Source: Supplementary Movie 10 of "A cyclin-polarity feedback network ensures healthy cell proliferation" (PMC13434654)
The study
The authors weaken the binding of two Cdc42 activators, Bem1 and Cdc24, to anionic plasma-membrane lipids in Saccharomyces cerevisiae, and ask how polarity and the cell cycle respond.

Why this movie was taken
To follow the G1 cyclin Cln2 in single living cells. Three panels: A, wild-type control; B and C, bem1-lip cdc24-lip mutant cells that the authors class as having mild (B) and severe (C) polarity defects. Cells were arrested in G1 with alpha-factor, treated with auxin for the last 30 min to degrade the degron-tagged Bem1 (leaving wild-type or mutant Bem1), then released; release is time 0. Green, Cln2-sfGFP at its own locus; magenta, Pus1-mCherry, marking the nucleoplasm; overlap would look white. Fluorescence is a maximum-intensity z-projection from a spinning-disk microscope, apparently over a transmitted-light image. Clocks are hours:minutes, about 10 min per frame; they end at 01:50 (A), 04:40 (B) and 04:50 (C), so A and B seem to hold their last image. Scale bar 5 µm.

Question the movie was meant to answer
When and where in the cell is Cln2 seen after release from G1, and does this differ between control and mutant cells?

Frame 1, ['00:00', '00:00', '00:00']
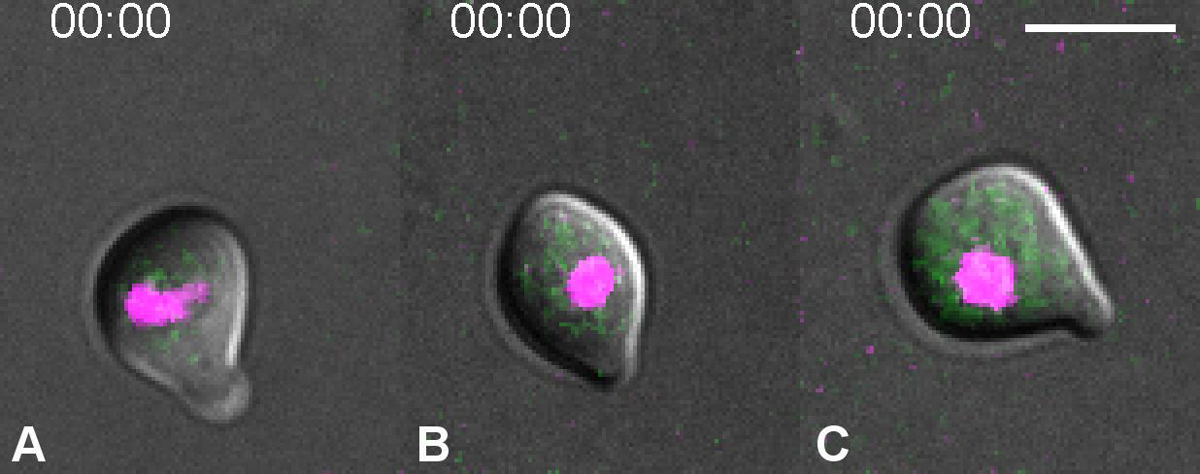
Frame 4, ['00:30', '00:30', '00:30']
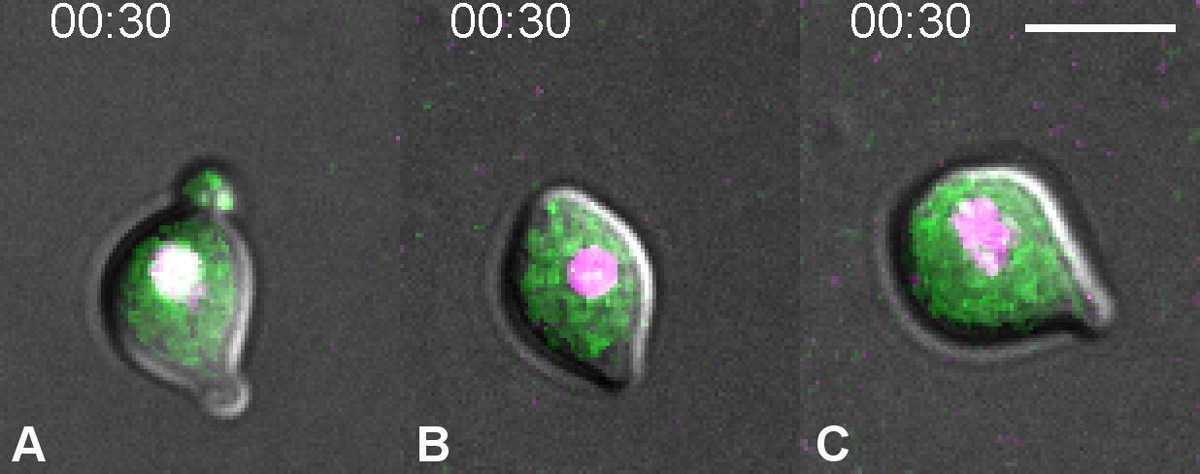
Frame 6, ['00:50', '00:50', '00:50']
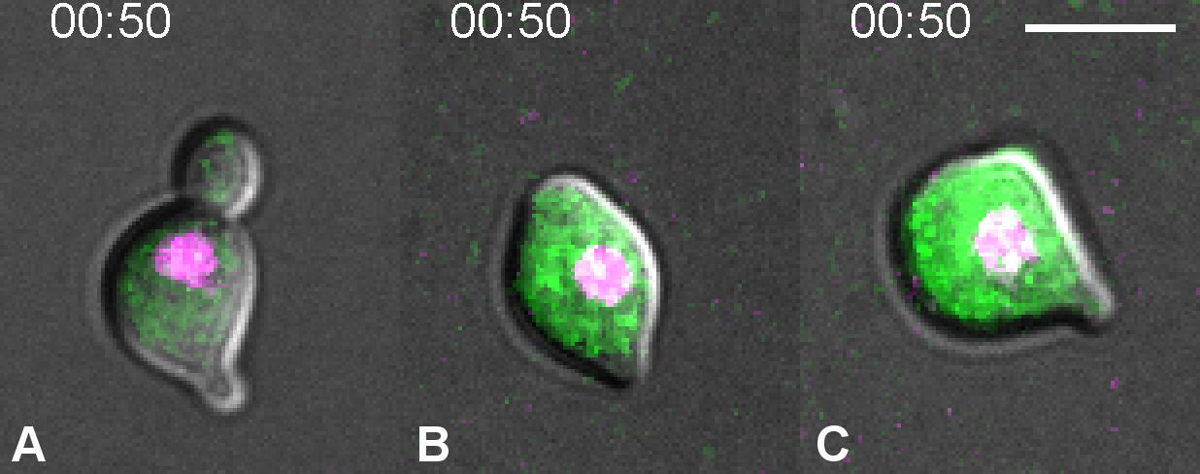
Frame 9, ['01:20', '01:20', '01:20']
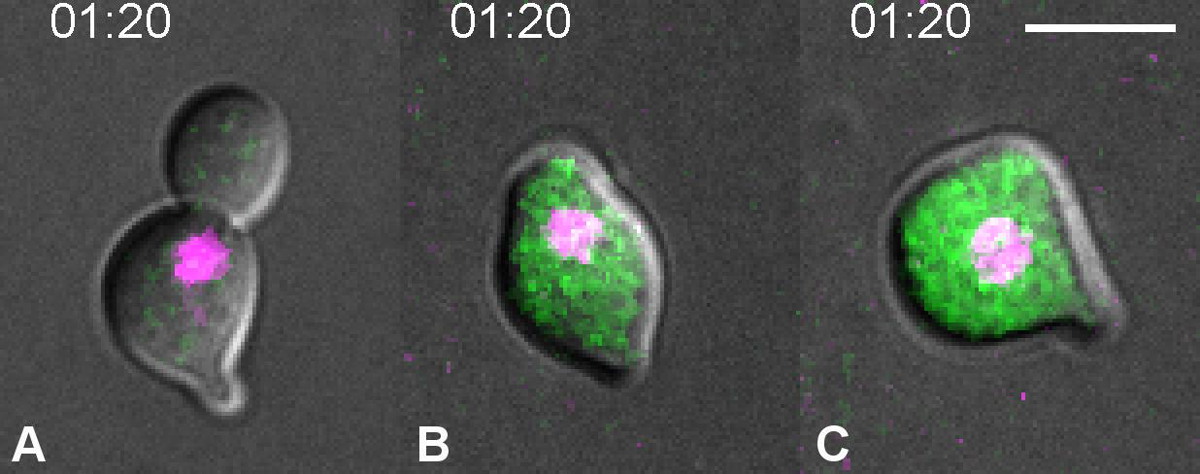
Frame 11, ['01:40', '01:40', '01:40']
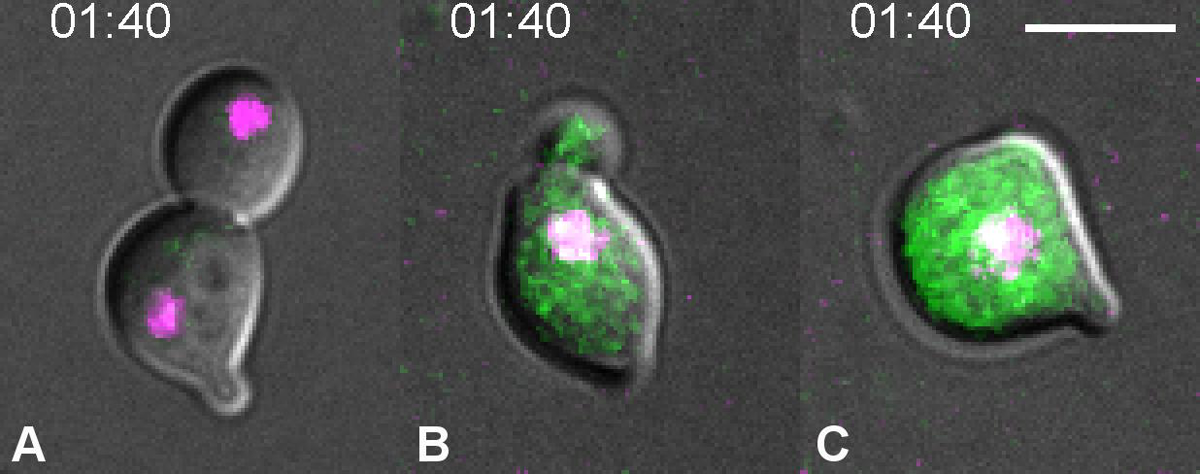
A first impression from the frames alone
Cln2 appears locally concentrated in the nascent bud, as bright spots or an apical patch. Seen: at 00:30 the control's tiny bud contains one or two Cln2 spots brighter than most of the mother's cytoplasm, and the bud stays relatively bright at 00:40. The mild mutant repeats this an hour later, with a bright spot in the dome at 01:30 and a bud brighter than much of the mother cytoplasm at 01:40. Two independent cells do the same at the same stage, and the notes do not explain it. Inference: a pool of Cln2 may be held at the polarity site, where Cln-Cdk1 could act on the Cdc42 machinery, or Cln2 may be carried in or made there. Alternative: the young bud lacks large organelles such as the vacuole and so shows undiluted cytoplasm, or out-of-focus autofluorescence contributes. If real, a mutant that cannot form a polarity site would also lack this Cln2 pool.

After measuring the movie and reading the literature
A G1 cyclin gathers at new bud tips
As a bud forms, the cell-cycle protein Cln2 shows small bright patches in it; these are faint in the two cells with normal Cln2, clear in the two cells with altered Cln2, and the paper already reports the build-up for the altered forms.

Budding yeast picks a growth site with the GTPase Cdc42, which G1 cyclins and their kinase help to switch on. A cyclin pool sitting at that site would make biological sense, so the bright spots in young buds deserved a check. The decisive tests cannot be run here: no opened movie has an untagged strain, an inert cytosolic protein or a Cdc42 marker.

The spots are present but modest. Of the two budding cells with native Cln2, one has a bud spot brighter than anything in the mother (the mild mutant at 01:30), and the other has signal leaning toward the tip (the control at 00:30). Neither has both. The control's bud as a whole is slightly dimmer than its mother, 0.87, and its peak stays within the mother's range in all five frames. In the mild mutant the apex is among the brightest places in the two frames before the bud is clear, yet the bud shows no tip bias ten minutes later, and a late, nearly empty bud also beats its mother, so noise can mimic the effect. The one severe cell has an apex dimmer than its body in six of six sampled frames. All values come from contrast-adjusted projections.

Two cells with altered Cln2 are clearer. Cln2 forced out of the nucleus forms a cap that rides the tip for about 20 minutes and exceeds anything in the mother, then spreads. Cln2 that resists destruction holds a cap in the outer bud in four of four profiled frames, spanning 30 minutes, with the neck side dimmer. Such gradients are hard to explain by a bud that merely lacks a vacuole. That native Cln2 does the same, faintly and briefly, is inference at roughly even odds.

The paper has largely got there. It states that stabilised Cln2 is enriched in the growing bud and that the exported form accumulates in a polarised way; in the review file the authors call the extent of the former unreported before. Fig. 5a, showing this movie's cells, displays the faint native spots, but the passages read describe native Cln2 only as nuclear and cytoplasmic, and no plot seen gives a bud ratio. Literature searches found no separate description, but the open set is incomplete.

What is left is narrow: whether native Cln2 reaches the site before the bud. Imaging every 1-2 minutes with a cytosolic reference, a Cdc42 marker and an untagged control would settle it.

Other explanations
1. Undiluted cytoplasm in a young bud without a large vacuole (25% as main cause in A and B). For: whole-bud brightness is near the mother's (0.87 in A; 1.04 in B at frame 11), and B frame 11 and Movie 12 frame 11 lack a tip bias. Against: outer-half gradient in A frame 4, Movie 12 frame 10 and Movie 14 frames 5-8.
2. Noise in a grainy maximum projection (15% for A and B). For: A's peaks are within the mother's range; B frame 14 exceeds the mother when signal is nearly gone. Against: B's apex ranks high in three consecutive frames (8-10) at the coming bud site.
3. Transmitted-light rim or autofluorescence (5%). For: part of A's frame-4 spot is on the rim; no untagged control. Against: grey cancels in green minus blue; the old mating-projection tip reads 0-1 in A and 4-9 in C, though that tip is a weak control.
4. Local synthesis from CLN2 mRNA, or carriage into the bud: ways to make the same pool, untested here.

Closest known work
Nearest, opened: PMC13434654, the source. Same protein and place, stated for cln2-4T3S and cln2-24A-NES. Left as new: only whether native Cln2 also does it, which its Fig. 5a displays without comment. PMC8431026 (opened at keyword passages): Cln2 docking promotes polarised growth and Cdc24 phosphorylation; no Cln2 image at the bud in those passages. PMC3405998 (opened, but the keyword search returned no passage; only its abstract opening was seen): location dictates which F-box proteins act on G1 cyclins; bud-tip Cln2 not checked. PMC2291192 (not opened, abstract opening only): G1 kinases phosphorylate the septin Shs1 and septins go to the bud site. The open set lacks much older Cln2 work, so earlier reports cannot be ruled out.

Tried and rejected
Whole-bud brightening in the control: rejected, 0.86-0.94 in frames 3-7. The first mother region included rim without signal (ratio 0.98 at frame 4) and was replaced by signal-positive pixels. Same-size circles placed in the mother reached above the bud mean in A at frames 3-7 (71 vs 42 at frame 4), and in B at frames 7-14 (121 vs 119 at frame 8; 85 vs 59 at frame 10); these maxima are inflated because partly masked circles were allowed, but they count against whole-bud enrichment. For Movie 12 A the bud mean passed the circle maximum in 3 of 7 frames (9, 11, 12). Old mating-projection tips are weak controls for a thin protrusion. Not done: measuring Movie 13 A, the bud-to-mother ratio in Movie 14 A, and the unbudded NES cell that the authors call polarised.

